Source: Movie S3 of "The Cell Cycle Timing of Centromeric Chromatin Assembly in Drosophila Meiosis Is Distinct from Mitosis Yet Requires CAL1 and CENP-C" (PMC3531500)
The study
The authors ask when in the cell cycle the centromeric histone CID (the fly CENP-A, a histone H3 variant that marks centromeres) is added to centromeres in Drosophila melanogaster. They use fixed and live imaging of larval brain cells and of male and female germ cells, and test which proteins are needed for it.

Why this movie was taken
It is part of the live imaging of male meiosis I. It follows a primary spermatocyte from a larval testis, starting at early prometaphase of meiosis I (stage M1b). The testis was dissected and disrupted with a fine needle in insulin-supplemented culture medium. No RNAi or drug treatment is described for this movie. GFP-CID (green) marks centromeres; H2Av-RFP (red) is a histone marker for chromatin. Single panel, DeltaVision fluorescence microscope; 20-30 z sections 0.2 µm apart were collected at each time point and deconvolved. Frames are 10 min apart, 7 frames in the file, no clock printed. Scale bar 15 µm.

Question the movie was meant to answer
Does the amount of GFP-CID at centromeres change during this part of meiosis I, and if so when, relative to what the chromosomes are doing?

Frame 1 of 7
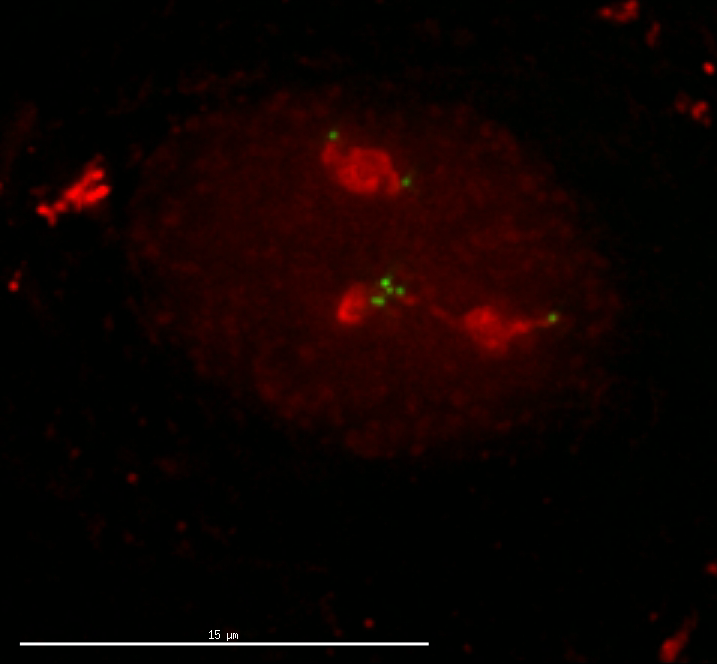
This primary spermatocyte is entering meiosis I, the division that separates homologous chromosomes while sister chromatids stay together. Fly males do this without crossovers or a synaptonemal complex; known pairing proteins hold the homologs together as four bivalents: X-Y, 2, 3 and the tiny fourth. Each homolog's sister centromeres normally act as one unit, so about eight centromere signals are expected. CID nucleosomes mark where kinetochores form, and because replication dilutes CID between sister chromatids, it must be replenished at some point. The movie tests whether centromeric GFP-CID rises, falls or holds as the division proceeds; this first frame is only the baseline.

The chromosomes are already compacted but lie far apart. H2Av-RFP marks three chromatin masses, probably the large bivalents, inside a wide, sharply bounded oval of unincorporated histone, which is the nucleoplasm. The envelope therefore still holds its contents, and in other live spermatocytes microtubules reach the chromosomes only minutes after this pool is lost (PMC5957430). One bivalent carries CID foci at opposite ends, about 3 µm apart. Spindle pull is not needed for that, because forces acting during prophase already drive homologous centromeres apart (PMC9359577). Another extends a thin chromatin arm tipped by one CID focus, with a fainter strand toward a cluster of about five foci beside the third, smaller mass. That makes roughly eight foci. The cluster probably combines centromeres of several bivalents, including the fourth, but I cannot assign them individually.

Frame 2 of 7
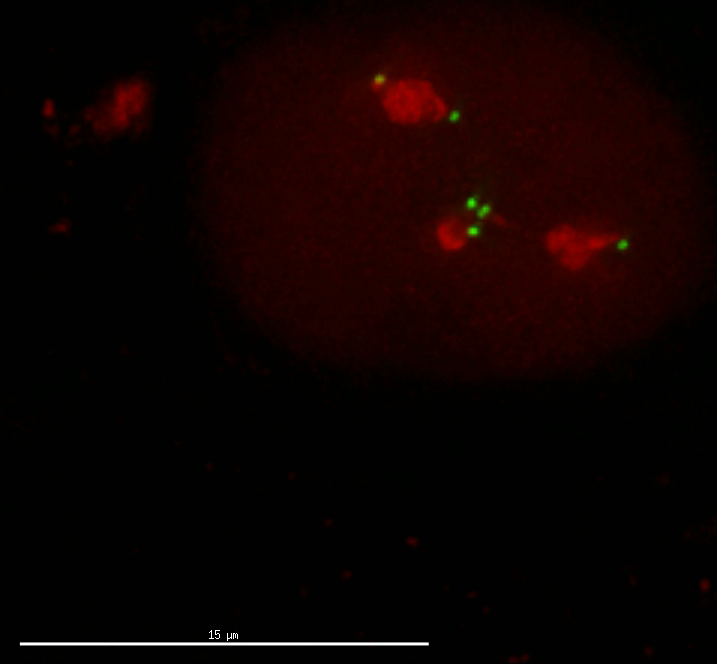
The spermatocyte still keeps its bivalents apart inside a closed nucleus: the diffuse H2Av-RFP remains confined to the oval at the same level, so the envelope has not yet let its contents go. The two larger masses stay 7.5-8 µm apart. The pair with opposed CID foci keeps a centromere spacing of about 3 µm, which its own chromatin can set without spindle tension. The neighbouring bivalent's centromere-tipped arm is slightly shorter, and this bivalent lies closer to the small mass. The strand that seemed to link them is now mostly lost from view, through retraction or simply dimming.

GFP-CID foci are brighter, including the isolated ones, which gain between about a third and 70 percent and where merging of neighbours cannot explain it, while H2Av-RFP on the chromosomes is slightly dimmer. That could be CID being added well after replication. However, the nuclear H2Av pool also changes from coarse-grained to smooth between the two frames, which suggests a change in focus or processing, so one interval cannot settle it. The central cluster now resolves into about four foci rather than five, probably through overlap of two centromeres rather than loss of one.

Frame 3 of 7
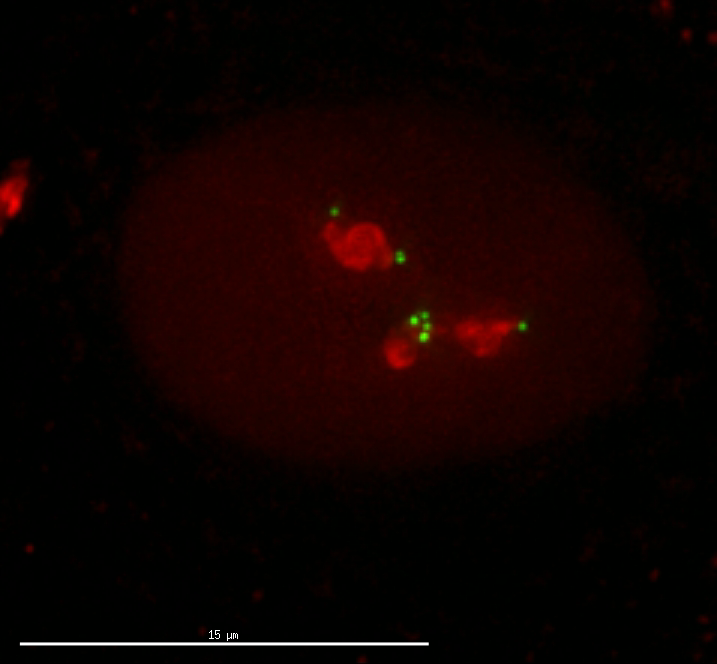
The spermatocyte is now gathering its bivalents while the nucleus is still closed: the two larger masses have closed from about 8 to 5.6 µm apart, and the right-hand one has moved to about 3 µm from the small mass, yet diffuse H2Av-RFP stays confined to the oval at an unchanged level. A spindle acting on kinetochores is therefore an unlikely cause. Continued condensation, release from the nuclear periphery, or forces passed through the envelope from outside are possible, but nothing here reports which. The first bivalent keeps its opposed centromeres about 3 µm apart as it moves. One of its CID foci looks two-lobed, near the optical limit; brief splitting of sister centromeres has been seen in other live spermatocytes even before envelope breakdown (PMC5957430).

A faint chromatin strand again reaches from the right-hand bivalent to the cluster, so its partner centromere probably lies there and the earlier disappearance was probably dimming. The cluster is more compact but still shows four foci.

The isolated GFP-CID foci no longer rise together: two are somewhat dimmer and only the two-lobed one is brighter, while the total over all foci changes by only a few percent. This weakens my earlier hint of loading, although focus or bleaching could hide a small gain.

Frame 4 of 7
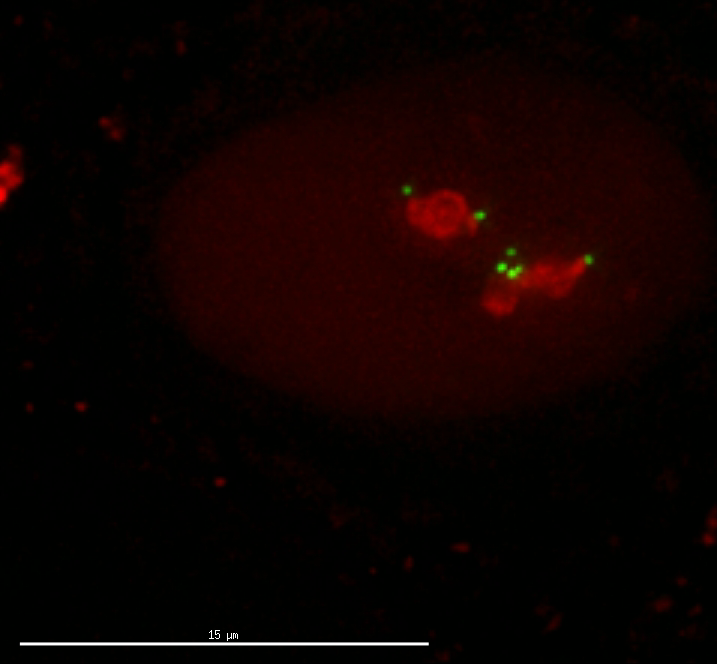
The spermatocyte continues drawing its bivalents together inside a nucleus that still retains its diffuse H2Av-RFP. The two larger masses close from about 5.7 to 4.7 µm, and the right-hand bivalent comes within about 2 µm of the small mass, so their chromatin nearly touches. Its chromatin now reaches the centromere cluster directly, and the distance from there to its outer CID focus shortens from about 3.6 to 2.8 µm. That strengthens the idea that its partner centromere lies in the cluster, and matches the spacing on the first bivalent, which stays near 2.8 µm while its axis turns slightly. The shortening fits chromosome condensation, which is known to bring homologous centromeres closer around envelope breakdown (PMC5957430). With the envelope still holding, neither bivalent can be called bi-oriented.

One CID focus moves away from the other three in the cluster, for a reason the markers do not show. The first bivalent's two-lobed focus persists, making paired sister centromeres more plausible.

GFP-CID on the isolated centromeres is essentially unchanged, so the bivalents gather without a clear gain over this interval.

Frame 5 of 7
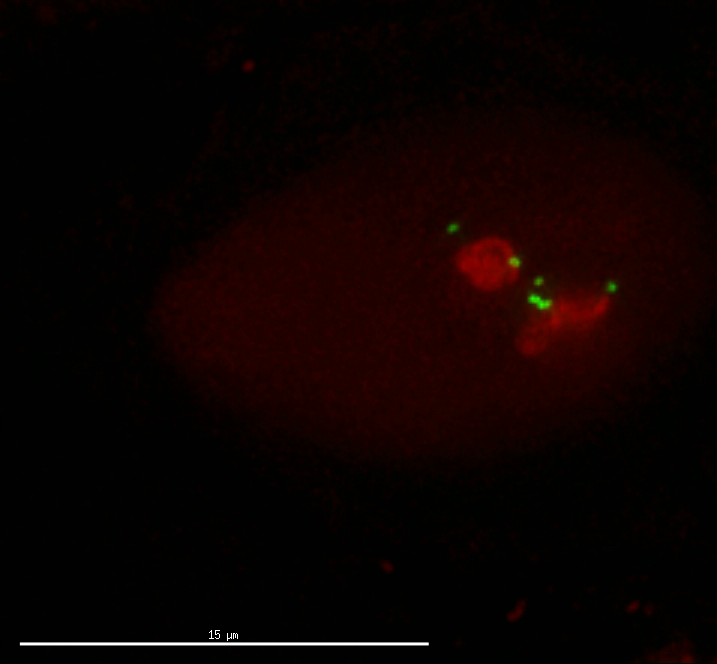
The spermatocyte continues drawing its bivalents together: the two larger masses close from about 4.8 to 3.8 µm, and the small mass's chromatin now runs into the right-hand bivalent's, although the chromatin still forms two groups. The nucleus now tapers at one end but remains closed: its diffuse H2Av-RFP dims only in step with the chromosomes, as bleaching or depth would cause, not as a leak would.

The first bivalent's CID foci remain opposed but are slightly closer, about 2.6 µm, and its chromatin sits nearer the inner focus, leaving a gap to the outer one. Further condensation or a tilt in depth could explain this. Its inner focus is no longer two-lobed, so the sister centromeres either came back together or turned out of view.

Three cluster foci now form a nearly continuous chain, while the fourth stays separate. The chain's brightness could reflect overlapping centromeres rather than added CID. Isolated GFP-CID foci show no clear gain even as H2Av-RFP dims somewhat, so centromeric CID appears roughly steady, although bleaching could mask a small increase.

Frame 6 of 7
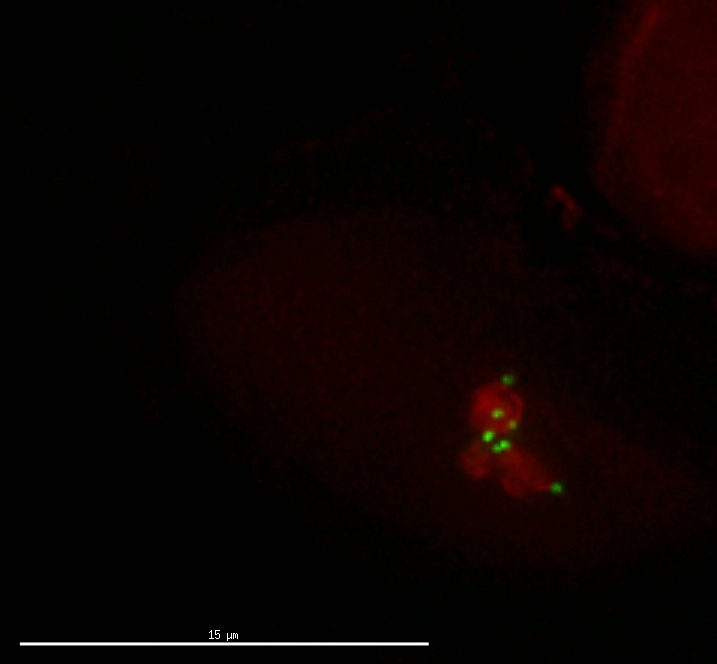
The spermatocyte's nucleus is probably beginning to open: diffuse H2Av-RFP falls by nearly half, while the chromosomes dim by only about a fifth and a neighbouring nucleus in the same view stays bright. In other live spermatocytes, loss of this pool marks nuclear envelope breakdown, and microtubules contact the chromosomes some minutes later (PMC5957430). Here a dimmer oval is still visible, so the loss is incomplete; a change in depth could account for part of it.

The bivalents now form one compact group, the larger masses closing from about 3.8 to 2.4 µm with the small mass beside both. The nucleus has turned by about 40 degrees, carrying the chromosomes with it, so their rotation need not be spindle reorientation. Grouping alone does not make a metaphase plate, and homologs have not visibly separated.

The right-hand bivalent keeps its outer centromere about 2.5 µm from the cluster. The first bivalent's spacing falls to roughly 1.3 µm, with its inner CID focus over chromatin; tilt in depth as the nucleus turned is the simplest explanation, with condensation possibly contributing. The chain of centromeres opens into one focus and a close pair, supporting crowding as part of its earlier brightness. Seven foci are distinguishable, and the isolated ones show no GFP-CID gain, although depth changes and bleaching limit this comparison.

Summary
The spermatocyte gathers its condensed bivalents inside a still-closed nucleus, and the nucleus then opens for meiosis I. At 0 min three compact chromatin masses lie well apart within a sharply bounded pool of free H2Av-RFP, and one bivalent already has CID foci at opposite ends, about 3 µm apart. From 0 to 10 min the two larger masses stay 7.5-8 µm apart. They then close to about 5.6 µm at 20 min, 4.8 at 30, 3.9 at 40 and 2.4 at 50. The nuclear pool keeps pace with the chromosomes' brightness until 40 min, falls by nearly half at 50 and is gone at 60. In other live spermatocytes its loss marks envelope breakdown, after which microtubules take some minutes to reach the chromosomes (PMC5957430). Most of the gathering therefore precedes likely spindle attachment, and the centromere spacings of 2.5-3 µm before 50 min are not evidence of bi-orientation. At 60 min what is presumably the same cell holds one tight chromatin group with CID foci on and around it, probably late prometaphase or metaphase I. Homologs have not separated, and the movie ends before anaphase.

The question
The movie answers this partly. GFP-CID looks brighter between 0 and 10 min, by a third to about 70 percent on isolated centromeres and by about half over all foci, before the bivalents close together and well before the nucleus opens. The texture of the nuclear pool changes in the same interval, so focus or processing could produce this gain. From 10 to 60 min the total over all foci stays within about 10 percent of its 10-min level, with no rise or fall tied to chromosome gathering, loss of the nuclear pool or final compaction. The simplest reading is that centromeric CID is roughly constant from 10 min on, with an early gain unproven. This fits fixed-cell work in which CID rises about 2.5-fold during prophase I, with prometaphase I taken as its maximum (PMC13317442). Bleaching could hide slow loading, and summed intensities from many cells, corrected for it, would be needed. Loading before or after this window is not tested here.

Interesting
1. The bivalents converge for at least 20 min while free histone is still held in the nucleus. Other live work describes bivalents being swept to the centre after envelope breakdown, by spindle assembly and even without working kinetochores (PMC5957430). An earlier approach could come from condensation, release from the nuclear periphery or forces passed through the envelope; slowed progress in culture is also possible. I am confident of the order, not of the cause. Labelled tubulin and lamin, with and without microtubule depolymerisation, would test it.

2. Four or five centromeres stay close together beside the small mass from 0 to 50 min, even as chromosomes move. The fourth bivalent lies with the X-Y territory in most late-prophase spermatocytes (PMC9359577), so the cluster may be X, Y, both fourths and one centromere of the right-hand bivalent. The clustering is clear; its membership is a guess. Chromosome-specific DNA probes after live imaging, with three-dimensional tracking, would identify the members.

3. The first bivalent's H2Av-RFP is often brighter at its rim than inside (0, 20 and 30 min). Its chromatin may be looped around a core, or H2Av may be unevenly distributed. I have low confidence, because deconvolution can create rims. A DNA dye and another tagged histone, examined in raw sections, would distinguish these.

